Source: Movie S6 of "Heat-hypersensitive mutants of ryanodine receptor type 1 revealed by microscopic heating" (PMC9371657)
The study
The authors use an infrared laser to warm cells locally and briefly while imaging calcium, to test how temperature affects calcium release through RyR1, the calcium release channel of skeletal muscle. They compare normal RyR1 with mutants linked to malignant hyperthermia, in HEK293 cells and in mouse muscle.

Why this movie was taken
It is the wild-type member of a pair with a mutant (R2509C) fibre given the same heat pulse. A single flexor digitorum brevis muscle fibre isolated from a wild-type mouse is loaded with the calcium indicator Cal-520 (green, brighter when cytosolic calcium rises). Confocal imaging, one panel. Base temperature 23 °C; the heat pulse raises it by 3.5 °C. The printed clock runs from -4.956 s to 10.033 s over 125 frames, about 0.12 s apart. The matching figure labels 0 s as before heating and 5 s as during heating; exact on and off times are not given. Scale bar 50 µm. The small round spots outside the fibre are not identified.

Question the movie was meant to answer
Does the calcium signal, or the fibre itself, change in any way around a small heat pulse, and if so when and where?

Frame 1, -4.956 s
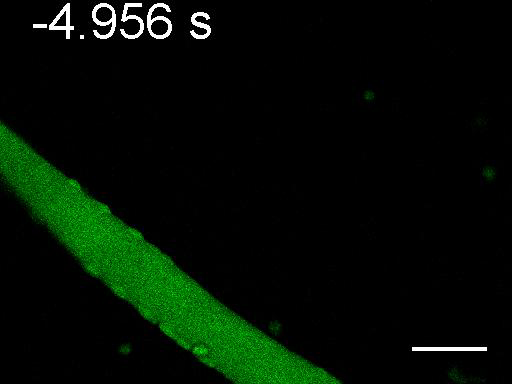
This muscle fibre is at rest before the heat pulse, holding cytosolic calcium low while its sarcoplasmic reticulum (SR) keeps a large store. Normally an action potential runs down the transverse tubules, where the voltage sensor Cav1.1 mechanically opens RyR1 in the facing SR membrane. Calcium floods out, binds troponin C and lets myosin pull on actin; SERCA then pumps it back and the fibre relaxes. Here there is no stated electrical stimulus: the experiment asks whether 3.5 °C of warming alone makes wild-type RyR1 leak enough calcium to raise Cal-520 or shorten the fibre. Malignant hyperthermia mutations are known to make the channel open more easily, so this fibre sets the normal reference.

Cal-520 is moderate and nearly even along the roughly 40 µm wide fibre, with no local hot spot or wave front, as expected for closed channels and balanced leak and uptake. Its intensity alone cannot give an absolute calcium level. The fibre is gently curved and smooth, without a contraction knot. Small bulges along its edges are probably peripheral myonuclei, and one brighter oval body may be a nucleus or an attached satellite cell. One frame cannot exclude slow drift, so the coming seconds supply the baseline.

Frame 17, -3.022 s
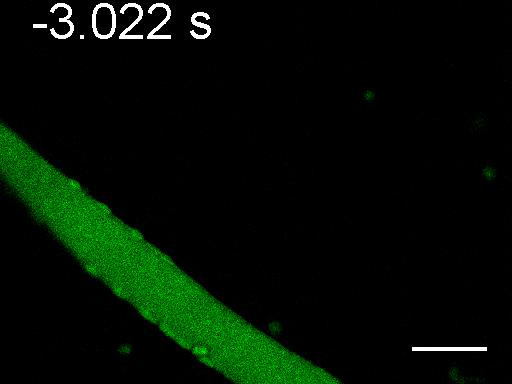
The resting fibre holds steady over these two seconds: Cal-520 stays at the same level along its whole length, with only pixel noise between frames, and neither edge moves. The calcium leaking from the SR is therefore probably matched by SERCA uptake, with no net release large enough to detect. The peripheral bulges, which would be carried along if the sarcomeres shortened, keep their spacing, so the fibre shows no sign of contracting either.

This begins to answer the earlier worry about drift, since neither dye loss nor a slow calcium rise is apparent on this timescale. It also shows no spontaneous waves or twitches that could later be mistaken for a response to heat. The limit is sensitivity: single calcium sparks, which are small and last only tens of milliseconds, could pass unseen at about 0.12 s per frame.

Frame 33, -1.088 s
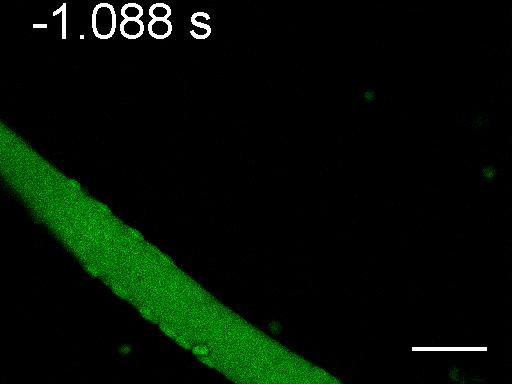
The fibre stays at rest: over these two seconds Cal-520 changes by no more than the frame-to-frame noise, and the edges and the bulges along them keep their positions. The resting balance between SR leak and SERCA uptake therefore appears to have held for almost 4 s, with no calcium wave and no visible shortening.

This steady stretch makes the comparison with the coming heat pulse cleaner, because a sustained shift in signal or shape would stand out from it. The direction of any shift will matter. Calcium leaving through RyR1 should brighten Cal-520, whereas warming commonly dims fluorescent dyes directly, so a small drop need not mean that cytosolic calcium fell.

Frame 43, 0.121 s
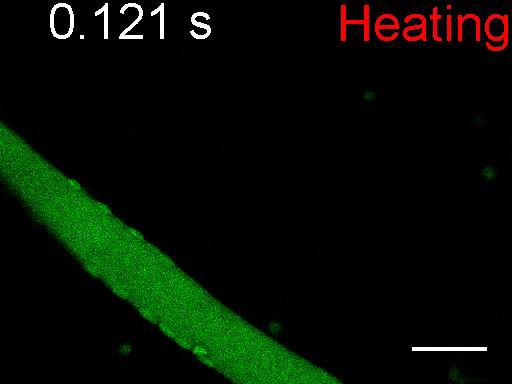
The fibre has just entered the labelled heat pulse, and wild-type RyR1 shows no sign of a large release: Cal-520 does not brighten anywhere along it, and the edges and bulges stay in place. The heating label is absent at -0.121 s and present at 0.121 s, which brackets its onset. The preceding second was as steady as before, so the resting baseline holds right up to the pulse.

The fibre does not dim either: its average Cal-520 in this frame is within 0.1% of the level before the pulse. Warming usually affects dye brightness almost at once, so an unchanged signal suggests that little of the 3.5 °C has reached the fibre yet, and that the label may run slightly ahead of the warming. The frame therefore says nothing yet about how the warmed channel behaves, and a slower leak that outpaces SERCA would need seconds to show.

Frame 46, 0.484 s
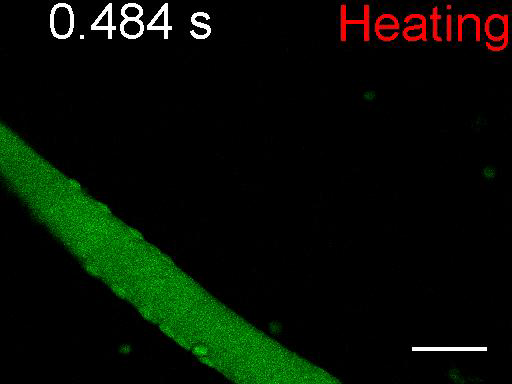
The wild-type fibre now responds to the heat, but with a dimming and not a calcium release: between 0.363 and 0.484 s Cal-520 drops by about 2.5% in a single frame, to a similar extent along the whole fibre. Until 0.363 s it was still at the resting level. A fall this abrupt and uniform is probably a direct effect of warming on dye brightness or on the light path, since SERCA would have to lower calcium everywhere at once within about 0.1 s. In other infrared experiments, heating also cuts fluorescence sharply by forming a thermal lens that defocuses the image (PMC13557455). The drop probably marks when the warming reached the fibre, about 0.4 s after the label.

The fibre also gives no sign of having fired. In other excitable cells, fast infrared heating can briefly depolarise the membrane by changing its capacitance. If that had triggered an action potential here, Cav1.1 would have opened RyR1 along the whole fibre, and the calcium rise and twitch would probably have shown in at least one frame. Neither appears.

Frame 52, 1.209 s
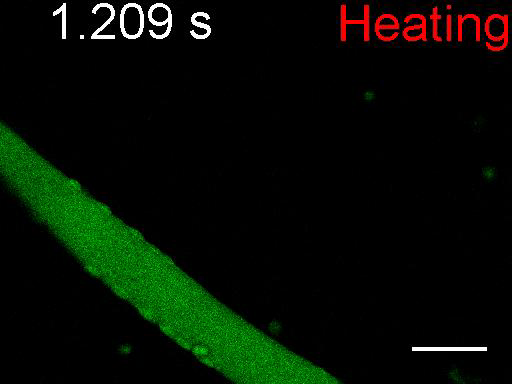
The wild-type fibre shows no net calcium rise more than a second into the pulse; Cal-520 instead keeps falling. After the first abrupt step it slides more slowly, to about 4% below rest by 1.209 s, along the whole fibre and with no patch brightening or spreading. The bulges keep their spacing, so the sarcomeres have not visibly shortened.

The slower part of the fall could be the temperature still settling, a small loss of focus, or warmed SERCA drawing resting calcium down a little. The movie cannot separate these, but all of them run opposite to a release. If warming had opened enough RyR1 to outpace uptake strongly, calcium would probably have begun to climb over this second and offset the dimming, and it has not. A smaller leak could still be hidden beneath the falling dye signal or balanced by faster pumping. A slower response later in the pulse remains possible.

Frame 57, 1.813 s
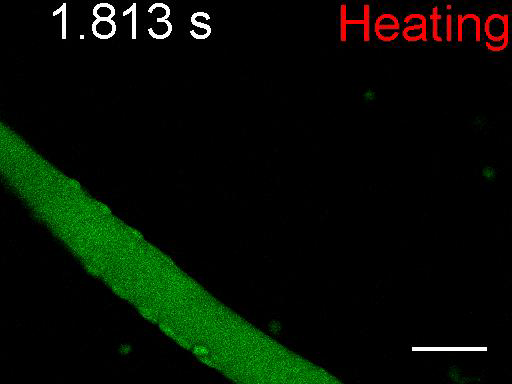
The wild-type fibre still shows no calcium release after about 1.8 s of labelled heating. Cal-520 is settling about 4.5% below rest, no region brightens against the rest of the fibre, and the bulges keep their spacing. The fibre as a whole may have started to edge sideways, away from the side that carries the oval body, by only about 0.1 µm.

The added time bears mostly on a delayed, self-reinforcing release. If a few warmed RyR1 channels were leaking, the released calcium could in principle open their neighbours, and a wave would start at one site and spread. No such site appears here. In adult mammalian fibres this calcium-induced release is known to be restrained, partly by resting Cav1.1 and cytosolic magnesium, and that restraint probably still holds at this modest warming. The frames cannot show the restraint itself, and a small, uniform leak hidden under the dimming remains possible.

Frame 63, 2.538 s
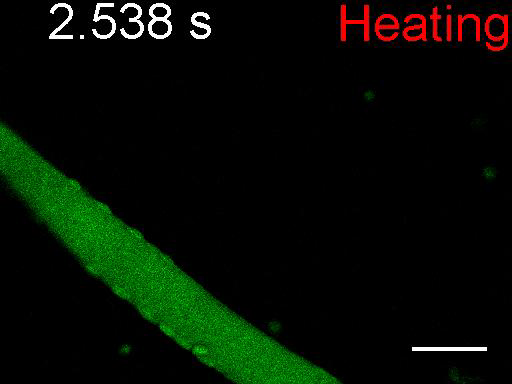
The wild-type fibre holds a new, slightly dimmer steady level about 2.5 s into heating, with no sign of net calcium release. Cal-520 has nearly stopped falling, at about 5% below rest, and all stretches of the fibre, the edge bulges and the oval body share the drop to a similar extent. No bright patch forms, and there is no evidence that myosin has been activated enough to shorten the fibre.

The shared dimming helps with its cause. Some of the small bodies lying free outside the fibre also look fainter during the heat, although they are too dim to judge one by one. A change that reaches structures beyond the muscle cell fits a thermal effect on dye or optics better than SERCA lowering calcium in the fibre. The edges are about as sharp as before, so a large loss of focus is unlikely. A small leak balanced by SERCA, or masked by the dimming, is still not excluded.

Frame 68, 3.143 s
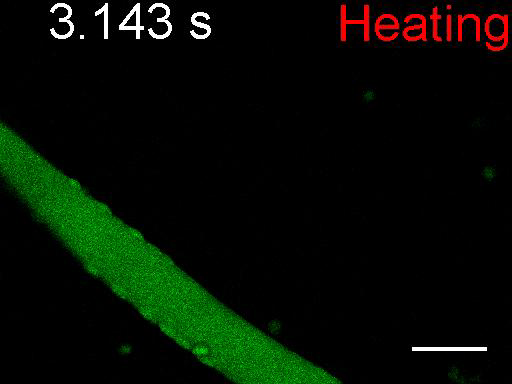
The wild-type fibre shows no calcium release just over 3 s into heating. Cal-520 stays at its lowered level, about 5% below rest, with no sustained rise along the fibre or at any one site, and the oval body varies only within its noise. The bulges keep their spacing, so there is no sign of contraction either.

A plateau is informative. A leak that grew with time would make the signal turn upward from the dimmed level, and it does not, so release and uptake again appear balanced at the warmer temperature.

The result is physiologically reasonable: 3.5 °C above 23 °C is only about 26.5 °C, well below the body temperature at which mouse RyR1 normally has to stay closed at rest. One caution is that the movie has not yet shown that this fibre can release calcium. A poorly filled SR or an unresponsive fibre could look equally free of release, although its smooth, uncontracted shape gives no hint of damage.

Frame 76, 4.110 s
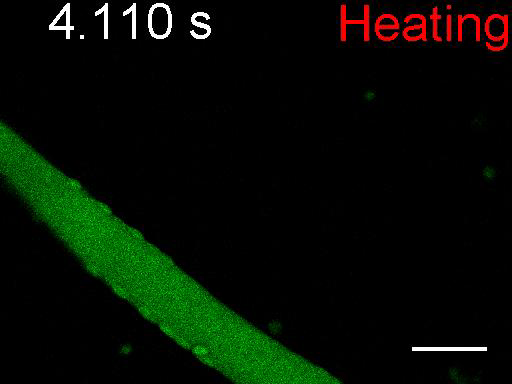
The wild-type fibre still shows no calcium build-up about 4.1 s into heating, but it is slowly moving. Cal-520 stays about 5% below rest, while the fibre has slid sideways by about 0.2 to 0.3 µm, away from the edge with the oval body. The free bodies well away from it stay put, so this is movement of the fibre and not drift of the whole field. The bulges keep their spacing along the fibre to within about 0.2 µm, so no sarcomere shortening is evident.

Such a small slide without a calcium rise could be passive, from thermal expansion or warmed fluid pushing the fibre, or could reflect slight tension. Heat can activate muscle without calcium: in fast skeletal myofibrils, thin filaments begin to slide near 30 °C and clear shortening needs about 40 °C (PMC10591409). The roughly 26.5 °C reached here is below both, so passive movement is more likely, but the frames do not measure force.

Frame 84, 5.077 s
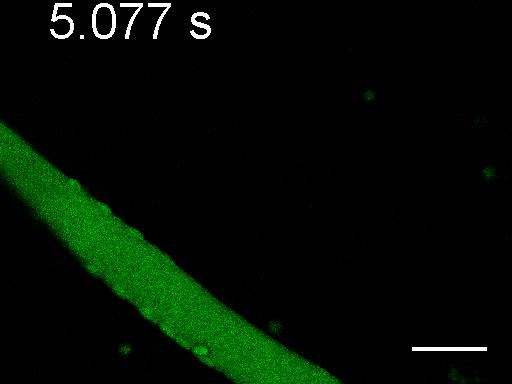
The wild-type fibre has come through the labelled pulse of about 5 s without visible net calcium release; the label is present at 4.956 s and absent at 5.077 s. Cal-520 is still about 5.5% below rest in this first unlabelled frame, so the fibre is probably still warm. During the last second its sideways slide grew to about 0.4 µm, with no matching change in bulge spacing. RyR1 leak therefore stayed within what SERCA and buffering could handle, as far as the dimmed dye can show.

Switching the heat off is a second test. In HeLa cells, heating followed by recooling is known to be able to set off a calcium rise (PMC10220034), probably because warmed SERCA slows again while release through IP3 receptors continues. This frame cannot test that, because the dye signal gives no sign that cooling has begun. The dimming should lift when it does, and any calcium hidden beneath it should then show as a signal above the old resting level.

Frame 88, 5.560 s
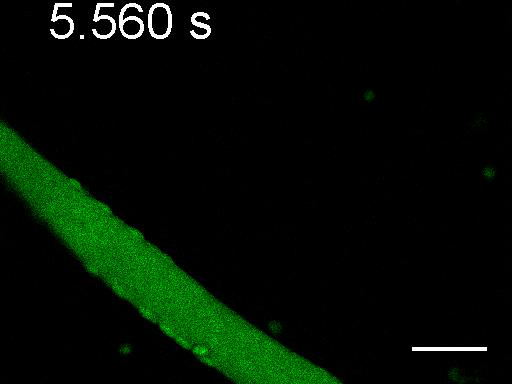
The wild-type fibre now begins to recover from the heat: Cal-520 stays about 5.5% below rest until 5.440 s and then rises by about 1.4% in one frame, to 4% below rest at 5.560 s. The rise is the same along the whole fibre and reverses part of the dimming, so it is probably the dye brightening again as the fibre cools. It is not a calcium burst, which should overshoot the resting level. The recovery starts about 0.5 s after the label goes off.

The fibre is also at its furthest sideways displacement, about 0.4 µm, while the bulges keep their spacing, so there is still no sign of shortening.

The recooling test has only just started. If warmed SERCA had been hiding a leak that outlasted the pulse, its slowing should let calcium climb over the coming second and push Cal-520 above its old resting level.

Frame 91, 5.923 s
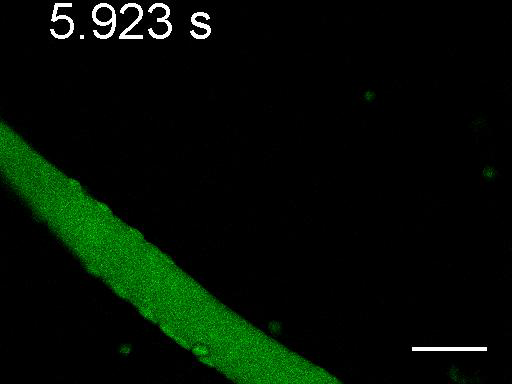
The wild-type fibre continues to recover almost 1 s after the heating label ends. Cal-520 has climbed to about 3% below rest, still under its resting level, and the fibre has begun to slide back toward its starting place, with bulge spacing unchanged. Both changes undo those of the pulse, which fits cooling.

One small site behaves differently. Inside the fibre, about 12 µm from the oval body, a spot about 5 µm across rises over the last two or three frames to about 10% above its earlier level relative to the rest of the fibre. A calcium spark lasts only tens of milliseconds, so a spark would not persist over successive frames. The spot may be a dye-rich structure brought into focus as the fibre shifts, or a lasting local calcium rise.

Cooling itself could in principle open release channels. Rapid cooling to near 0 °C is known to do so in heart muscle and in caffeine-treated skeletal muscle, but the return here is only from about 26.5 °C toward 23 °C. No fibre-wide release appears.

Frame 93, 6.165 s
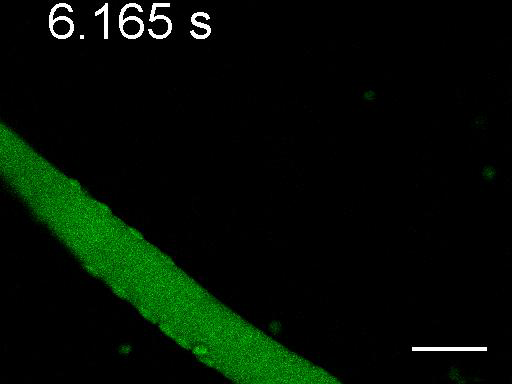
The wild-type fibre recovers further about 1.2 s after the heating label ends: Cal-520 is now about 2% below rest, and the fibre has slid most of the way back, to within about 0.1 µm of its starting place. The bulges keep their spacing, so the return does not look like sarcomeres re-lengthening.

The recovery is still from below, with no overshoot. If calcium had built up unseen during heating, the lifting of the dimming should uncover a level above rest, and it has not so far. The test is only moderately sensitive, because Cal-520 binds calcium with an affinity of a few hundred nanomolar, above typical resting calcium, so small shifts around rest would change its brightness little.

The small bright spot inside the fibre near the oval body persists without spreading, so it does not behave as the start of a calcium wave.

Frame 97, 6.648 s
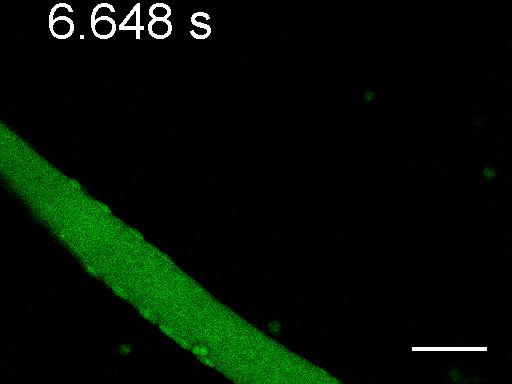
The wild-type fibre is nearly back at rest about 1.7 s after the heating label ends. Cal-520 has climbed to 1 to 2% below its resting level, and the fibre has returned to within about 0.1 µm of its starting place. It slows as it approaches the old level, as expected if the fibre is cooling toward bath temperature. The small spot near the oval body stays about 10% brighter than before and keeps its place.

The time course bears a little on the calcium store. If heating had drained the SR substantially, STIM1 could have opened Orai1 in the transverse tubules, a pathway known to activate quickly in skeletal muscle, and calcium entry might have pushed Cal-520 above rest. No such fibre-wide rise appears, which fits a store that stayed largely filled. This is weak evidence, because the entry is small, SERCA could absorb it, and the bath calcium is not stated.

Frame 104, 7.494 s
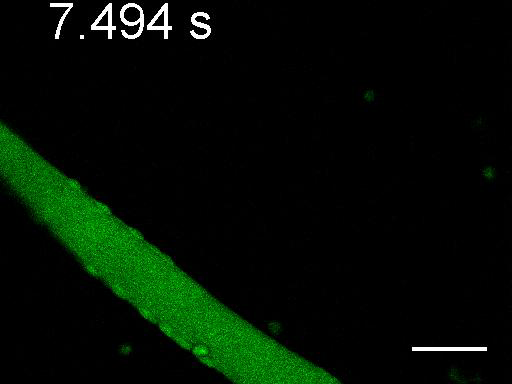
The wild-type fibre has recovered its resting state about 2.5 s after the heating label ends. Cal-520 closes the last part of the gap to within about 1% of its resting level, and the fibre is back in place with its bulge spacing unchanged. The whole return approaches rest from below with a time constant of about 0.7 s, much like the fall during heating, so one reversible thermal effect could explain both.

The shape of the return also bears on slow buffering. Fast mouse fibres are known to contain much parvalbumin, which could have soaked up a modest leak and handed the calcium back to SERCA over the following seconds. A large load might have left Cal-520 above rest and slowly decaying, and no such tail appears. A small load would be cleared unseen.

The spot near the oval body is an exception: it stays about 10% brighter with no decay, so it is not a passing release event.

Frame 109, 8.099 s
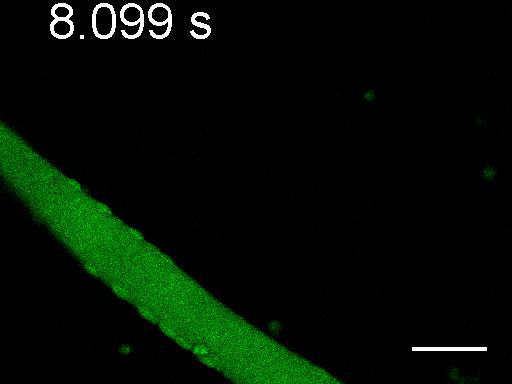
The wild-type fibre is at rest about 3.1 s after the heating label ends, with SR leak and SERCA uptake apparently balanced. Cal-520 stays within about 1% of its level before the pulse, and the bulges keep their spacing, so neither fibre-wide release nor shortening is evident. The small spot near the oval body stays brighter but does not spread.

The recovery also says something about the surface membrane. Had the infrared pulse torn or permeabilised it, calcium entering from the bath (if the bath contains calcium) would probably have brightened the fibre from the injured site and driven a local contracture, and dye could have escaped. The fibre shows no advancing bright front, clot-like shortening or lasting loss of Cal-520, so the sarcolemma probably stayed intact. The pulse therefore seems to have been a mild thermal test rather than an injury. A small stable spot alone is weak evidence of damage, since nearby edges and bulges do not contract toward it.

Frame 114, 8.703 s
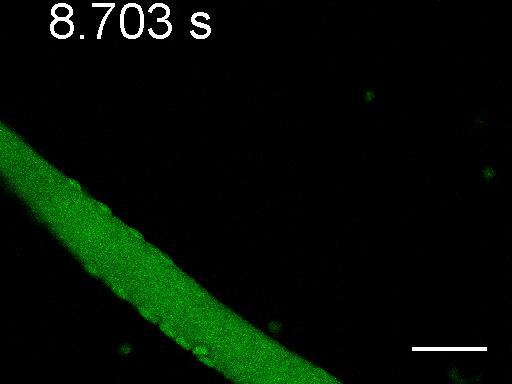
The wild-type fibre did not visibly change: about 3.7 s after the heating label ends, SR leak and SERCA uptake still appear balanced. Cal-520 stays at its resting level along the fibre to within noise, the bright spot near the oval body neither grows nor fades, and the myonuclear bulges keep their places, so neither spreading release nor shortening is evident.

The quiet fits a normal channel that does not start the cycle suspected in malignant hyperthermia. There, calcium leaking through mutant RyR1 makes SERCA and myosin burn ATP and give off heat, and that heat could open RyR1 further. Here a small dose of outside heat started no visible fibre-wide release, so the loop seems to lack its first step. A single fibre in a bath would lose its own heat almost at once, so the movie tests only the step from heat to calcium, not the whole cycle. Whether the mutant channel behaves differently needs the paired fibre.

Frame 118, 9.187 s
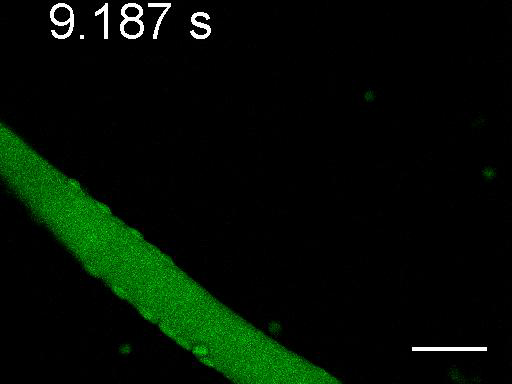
The wild-type fibre did not visibly change: about 4.2 s after the heating label ends, SR leak and SERCA uptake still appear balanced. Cal-520 stays at its resting level along the fibre to within noise, the edges and myonuclear bulges hold their positions, and the spot near the oval body remains brighter and fixed, so neither spreading release nor shortening is evident.

The bulges add a small point about slower signals. In cultured myotubes, IP3 receptors near the nuclei are known to produce calcium rises that follow stimulation by seconds and are strongest in the nuclei. If the bulges are myonuclei, a response of that kind should make them brighten and stay bright relative to the neighbouring cytosol. They only flicker from frame to frame, so no such late nuclear signal has appeared at the edges. The bright spot could be an out-of-focus nucleus, but its early, steady level does not look like a slowly building response. Adult fibres have much less of this pathway, and the myotube signals can last tens of seconds, so a later one is not excluded.

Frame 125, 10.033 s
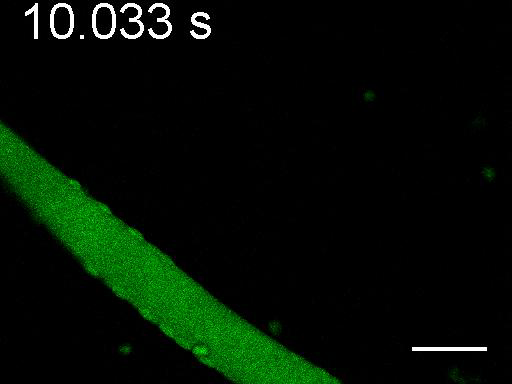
The wild-type fibre ends the movie at rest, about 5 s after the heating label goes off. Over this last second Cal-520 stays within 1% of its starting level, and the edges and myonuclear bulges hold their places, so neither late release nor shortening is evident. Only the small spot near the oval body differs from the start, about 10% brighter.

Across the whole record the fibre did respond to the heat, but not with a calcium rise. Cal-520 fell by about 5.5% and recovered, and the fibre slid sideways by about 0.4 µm and came back, both lagging the label by several tenths of a second or more. The dimming probably reflects warmed dye and optics. The simplest reading is that wild-type RyR1 stays mostly closed with 3.5 °C of warming from 23 °C, though a small leak hidden under the dimming or matched by pumping would look the same. The paired R2509C fibre brightens by almost 30% in its own movie under the same nominal warming, so the method can reveal heat-induced release. This wild-type fibre was never shown releasing calcium, so it still lacks its own positive control.

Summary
A resting muscle fibre stores calcium in its SR and keeps RyR1 mostly closed, while SERCA returns what leaks out. Normally Cav1.1 opens RyR1 after an action potential, and the released calcium switches on contraction. This movie asks whether mild warming alone can open wild-type RyR1.

From -4.956 s to 0.363 s, Cal-520 stayed level along the fibre and its edges did not move. The heating label is on from 0.121 s to 4.956 s. At 0.484 s Cal-520 dropped by about 2.5% in one frame along the whole fibre, then sank to about 5.5% below rest by the end of the pulse. It began to recover at 5.560 s and was back within 1% by about 7.5 s, without overshoot. The fibre also slid sideways by up to about 0.4 µm, most of it late in the pulse, and returned by about 6.6 s, with its bulges keeping their spacing. No wave or fibre-wide calcium rise appeared.

The simplest reading is that wild-type RyR1 stayed mostly closed at about 26.5 °C while warming dimmed the dye. A small leak matched by SERCA and buffering, or hidden under the dimming, would look the same.

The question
Yes, but only slightly, and not as a fibre-wide calcium release. The Cal-520 signal fell by about 5.5% along the whole fibre, from 0.484 s until about 5.44 s, and then recovered. The fibre shifted by less than half a micrometre and came back, without visible shortening. After the pulse, one spot about 5 µm across stayed about 10% brighter.

The movie answers clearly for large, sustained release: the paired R2509C fibre, given the same nominal warming, brightens by almost 30% in its own movie. It answers only partly for small or brief events. A rise of a few percent could be masked by the dimming, and single sparks could be missed. This fibre was never itself shown releasing calcium.

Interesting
First, the dimming is probably a direct effect of heat on dye or optics. It starts abruptly, affects all stretches alike, and reverses. In the authors' wild-type movie with 9 °C of warming, the fibre dims by about 14%, close to proportional, and an isolated spot outside that fibre dims too. Confidence is fairly high for a thermal effect, lower on how much is dye, focus or faster SERCA. A calcium-insensitive dye, and a repeat with SERCA blocked, would separate these.

Second, the fibre moves sideways while free bodies farther away stay put. This could be passive thermal displacement or slight tension. The movement is well measured, but its cause is unknown. Repeating the pulse with myosin blocked would tell.

Third, a small spot inside the fibre, about 12 µm from the oval body, brightens at about 5.7 to 5.9 s and stays bright without spreading. The change is clear, but its meaning is not: a structure may have come into focus when the fibre slid back, or local calcium may have stayed raised. Imaging in depth with a second, calcium-insensitive dye would decide.

